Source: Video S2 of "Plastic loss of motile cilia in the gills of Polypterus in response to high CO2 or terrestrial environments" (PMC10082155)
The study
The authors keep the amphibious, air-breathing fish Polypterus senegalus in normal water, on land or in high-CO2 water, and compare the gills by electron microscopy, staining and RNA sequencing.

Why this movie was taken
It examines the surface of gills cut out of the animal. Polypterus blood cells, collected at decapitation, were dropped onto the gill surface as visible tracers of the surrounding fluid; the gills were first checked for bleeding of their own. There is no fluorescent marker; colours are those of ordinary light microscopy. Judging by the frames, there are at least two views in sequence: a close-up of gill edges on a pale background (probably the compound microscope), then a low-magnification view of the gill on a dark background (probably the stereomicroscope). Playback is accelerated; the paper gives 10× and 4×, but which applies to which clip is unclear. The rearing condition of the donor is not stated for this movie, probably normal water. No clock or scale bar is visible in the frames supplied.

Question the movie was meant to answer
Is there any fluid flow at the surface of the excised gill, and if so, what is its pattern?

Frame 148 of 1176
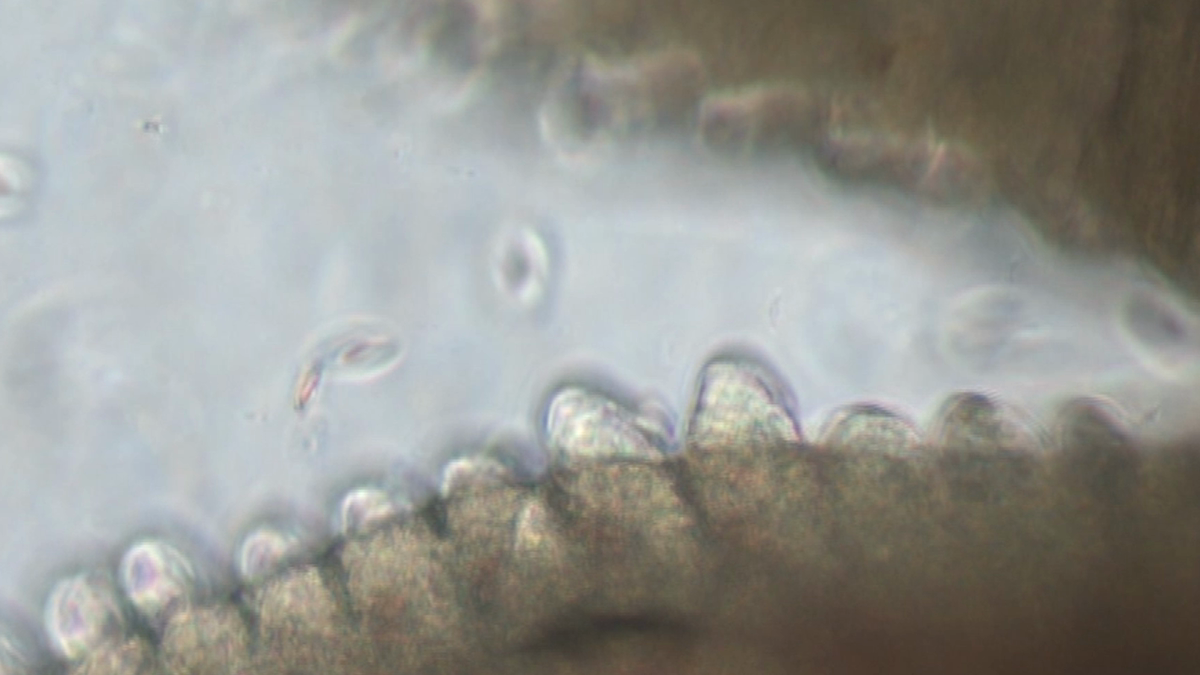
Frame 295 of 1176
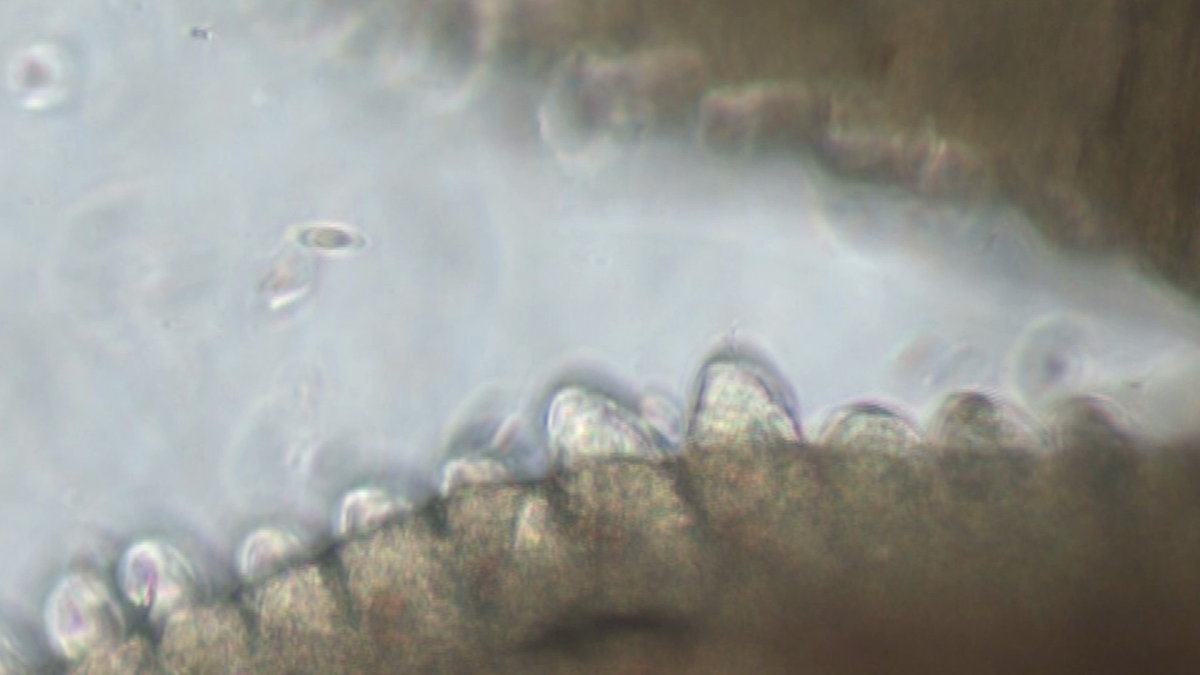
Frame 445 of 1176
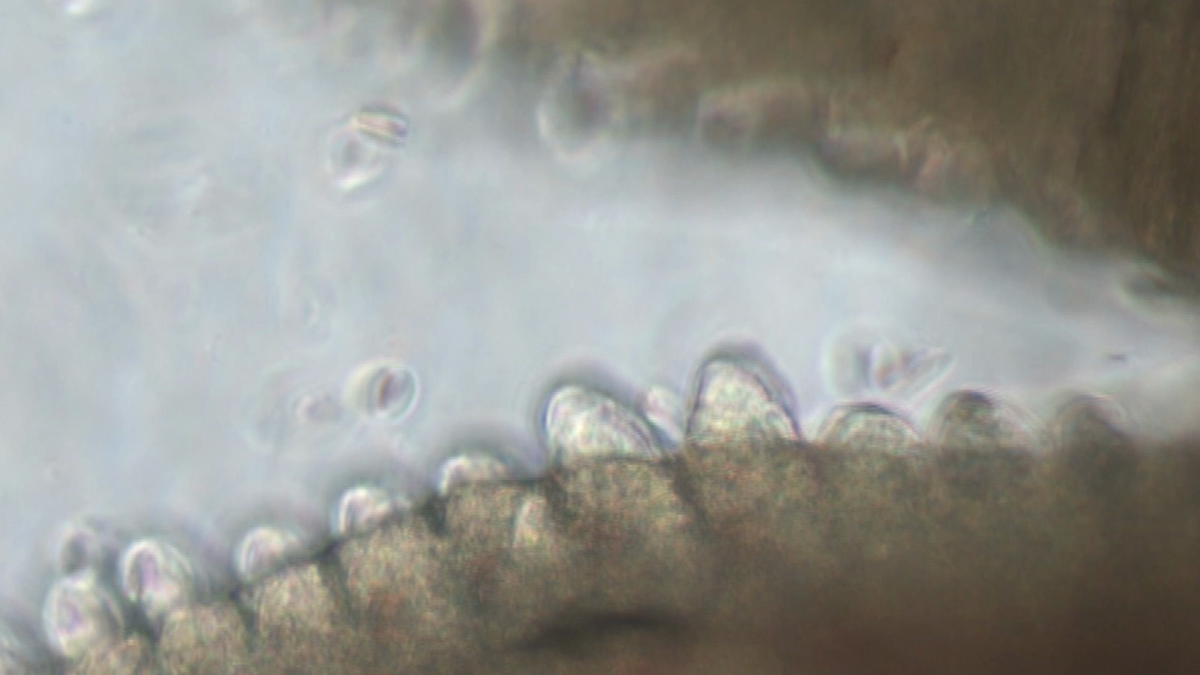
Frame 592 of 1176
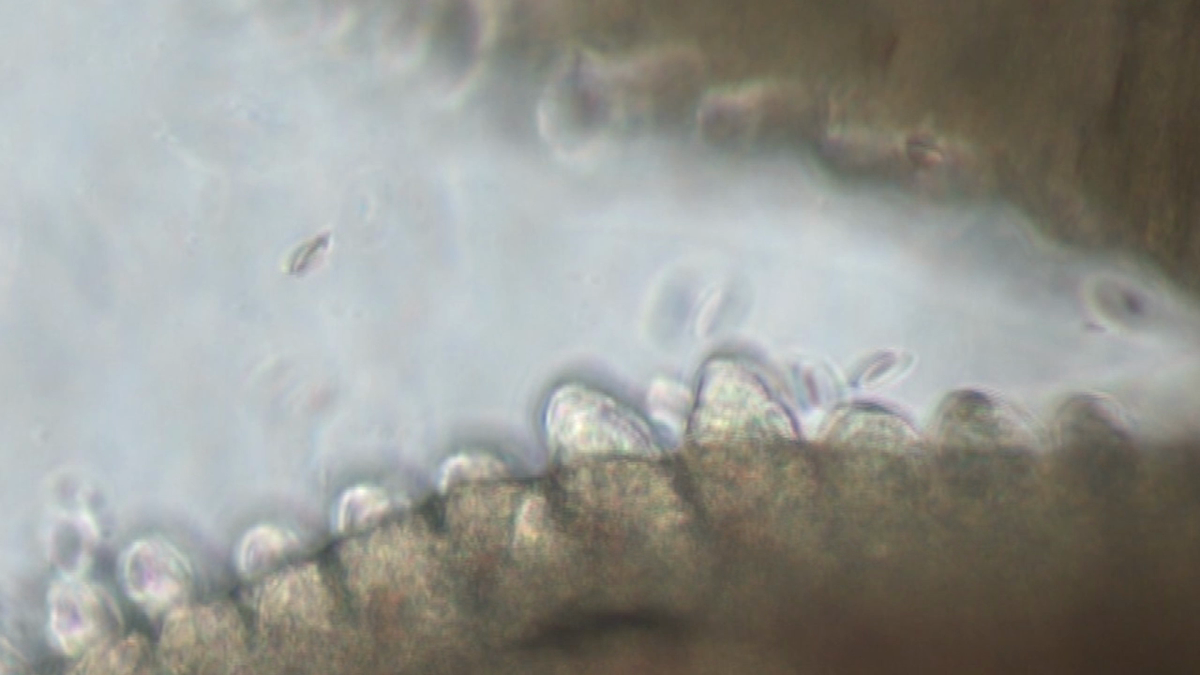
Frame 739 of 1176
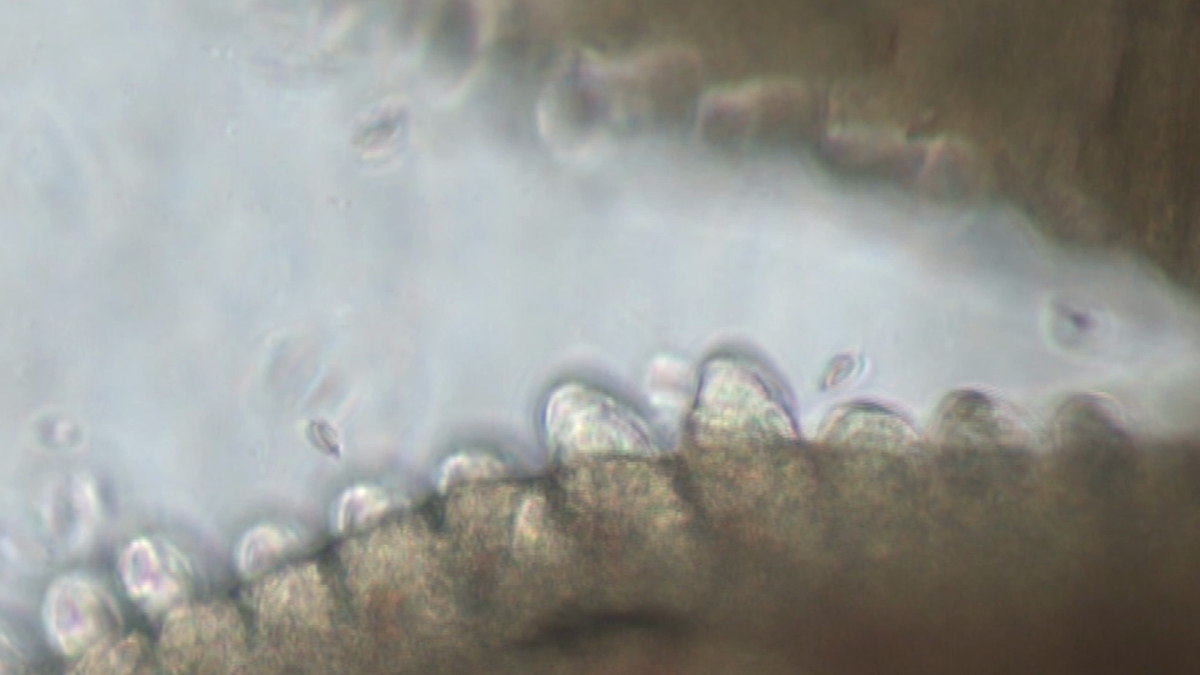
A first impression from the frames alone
Abrupt slow-to-fast switch at one fixed place on the epithelium. Seen: three cells race past the same low projections (about 91-103, 703-721, 763-781) at about ten times the mid-cleft pace or more. At least two were slow just upstream: the first creeps over the second-tallest projection, and the third, probably the cell that had stalled, creeps across the face of the tallest one (604-738) before it races. Each slows soon after leaving the surface. Established: passive flow is slowest beside a stationary wall. Inference: a localised wall motor, such as a dense ciliary patch, is likely; slow and fast epithelium lie side by side, so drive or shelter changes over about one lamellar spacing.

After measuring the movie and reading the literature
Three blood cells race along one gill stretch
On one excised Polypterus gill, all three blood cells seen skimming one short stretch of its surface moved about 11 to 18 times faster than cells floating mid-cleft, and slowed as they left; separate tufts of cilia could explain this, but no beating was seen.

What is missing comes first. No cilia are seen beating, no cilia-free gill was filmed with tracers, and there is one gill. Video S1 shows whole fish and cannot help. A test of whether the three racing cells peak at the same place beyond chance was equivocal: p = 0.21 for the peak, 0.014 for the overall profile, which shared paths inflate.

What is seen is still clear. The clip holds 143 distinct images over still tissue. Cells floating mid-cleft move about 5 px per image. Of three cells that skim the low projection beside the second-tallest one, in its plane, all three race: 87, 69 and 56 px per image at their fastest in that strip. Each then slows steadily as it leaves the wall (rank correlation about -0.96 in each). The third is the cell that had crept across the tallest projection at 2-8 px per image.

The 'single fixed switch' does not hold as written. Only one of the three creeps just upstream. The other two are already fast over the second-tallest projection, dip to 21-27, and race again; the third cell's top speed, 67, lies outside the strip. A fourth cell, defocused, crosses the same image position at 3-5 and speeds up only after moving off. A fifth bursts to 37 nearer the root. Nor is closeness to the wall enough: 48 near-wall steps range from 1.7 to 87, and the third cell upstream has a median of 4.2. Speed thus varies along the surface and probably with depth.

The best explanation, inferred, is that scattered ciliary tufts push cells passing close by. The paper shows such tufts in water-reared gills and their loss on land, and credits cilia with the overall flow. I put cilia as the drive at about 75%, and tuft spacing as the cause of the unevenness at about 55%. Depth differences surely add to it, and sticking may explain the long stall.

The paper reports flow direction and dotted cilia but no speeds or local variation in the text and figures read (figures). The nearest study opened, on frog embryo skin, already shows sparse multiciliated cells acting as local forces whose discreteness fades with height. What remains new is a small, single-gill example in a fish. High-speed imaging of this strip, and tracers on land-reared gills, would decide it.

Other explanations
1. Depth differences: cells out of the jet's plane look slow. For: D defocused and slow; A sharpens during its creep. Likely a contributor (about 50%); as whole cause, with a laterally even wall drive, about 20%, because C in the tallest-projection stretch is slow in fair focus. Untested: no z information.
2. Sticking then release into an evenly driven wall flow. For: C's long creep; about three other objects stay trapped near projections for hundreds of frames. Against: A and B show no comparable stall, and B and C dip mid-race. About 15% as main cause of the contrast.
3. Passive bath or lamp-driven current shaped by the projections: about 7%. Against: mid-cleft steady near 5 while the wall strip is fastest. Not excluded without a control.
4. Frame duplication, splice or stage jump: under 1%.
(1-3 overlap, so the figures need not sum to 100%.)

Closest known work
Nearest: PMC7616087 (opened), Xenopus embryo skin. Same: sparse multiciliated cells act as local wall forces; one cell's flow decays quickly with height, and discreteness is washed out above about one cell spacing. Differs: embryo skin, 14.5 µm cilia, beating imaged at 2000 frames/s. Left as new here: only the tracer-speed pattern on a fish gill.
PMC11870595 (opened): mouse ventricle, local microflows from ciliated domains; differs in being about direction on a ciliated ependyma.
PMC10082155 (source, opened): dotted cilia and overall flow, not linked at this scale.
PMC10497629 (keywords only): lungfish atlas; no gill-flow hit.
PMC12779159 (abstract opening only): simulations of ciliary density and cluster spacing.
Kemp 1996, lungfish gill cilia: known only through the source paper.

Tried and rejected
Frame-to-frame variability as a flicker detector: no positive control. First tracker pulled onto the trapped cell near x 665 for B's earliest steps; re-seeded tracking used instead. Automatic blob list recovered the racing tracks and the slow ones but fragments fast cells, so it was not used for speeds. Co-location shift test: peak p = 0.21, kept as evidence against a firm 'fixed place'. Second clip too coarse. Absolute speed not given: no scale bar or clock. Airway spatial-heterogeneity paper recalled from memory was not returned. Withdrawn from the first draft: that the three races peak alike, that the wall is fastest everywhere, and that they lie 'minutes' apart.

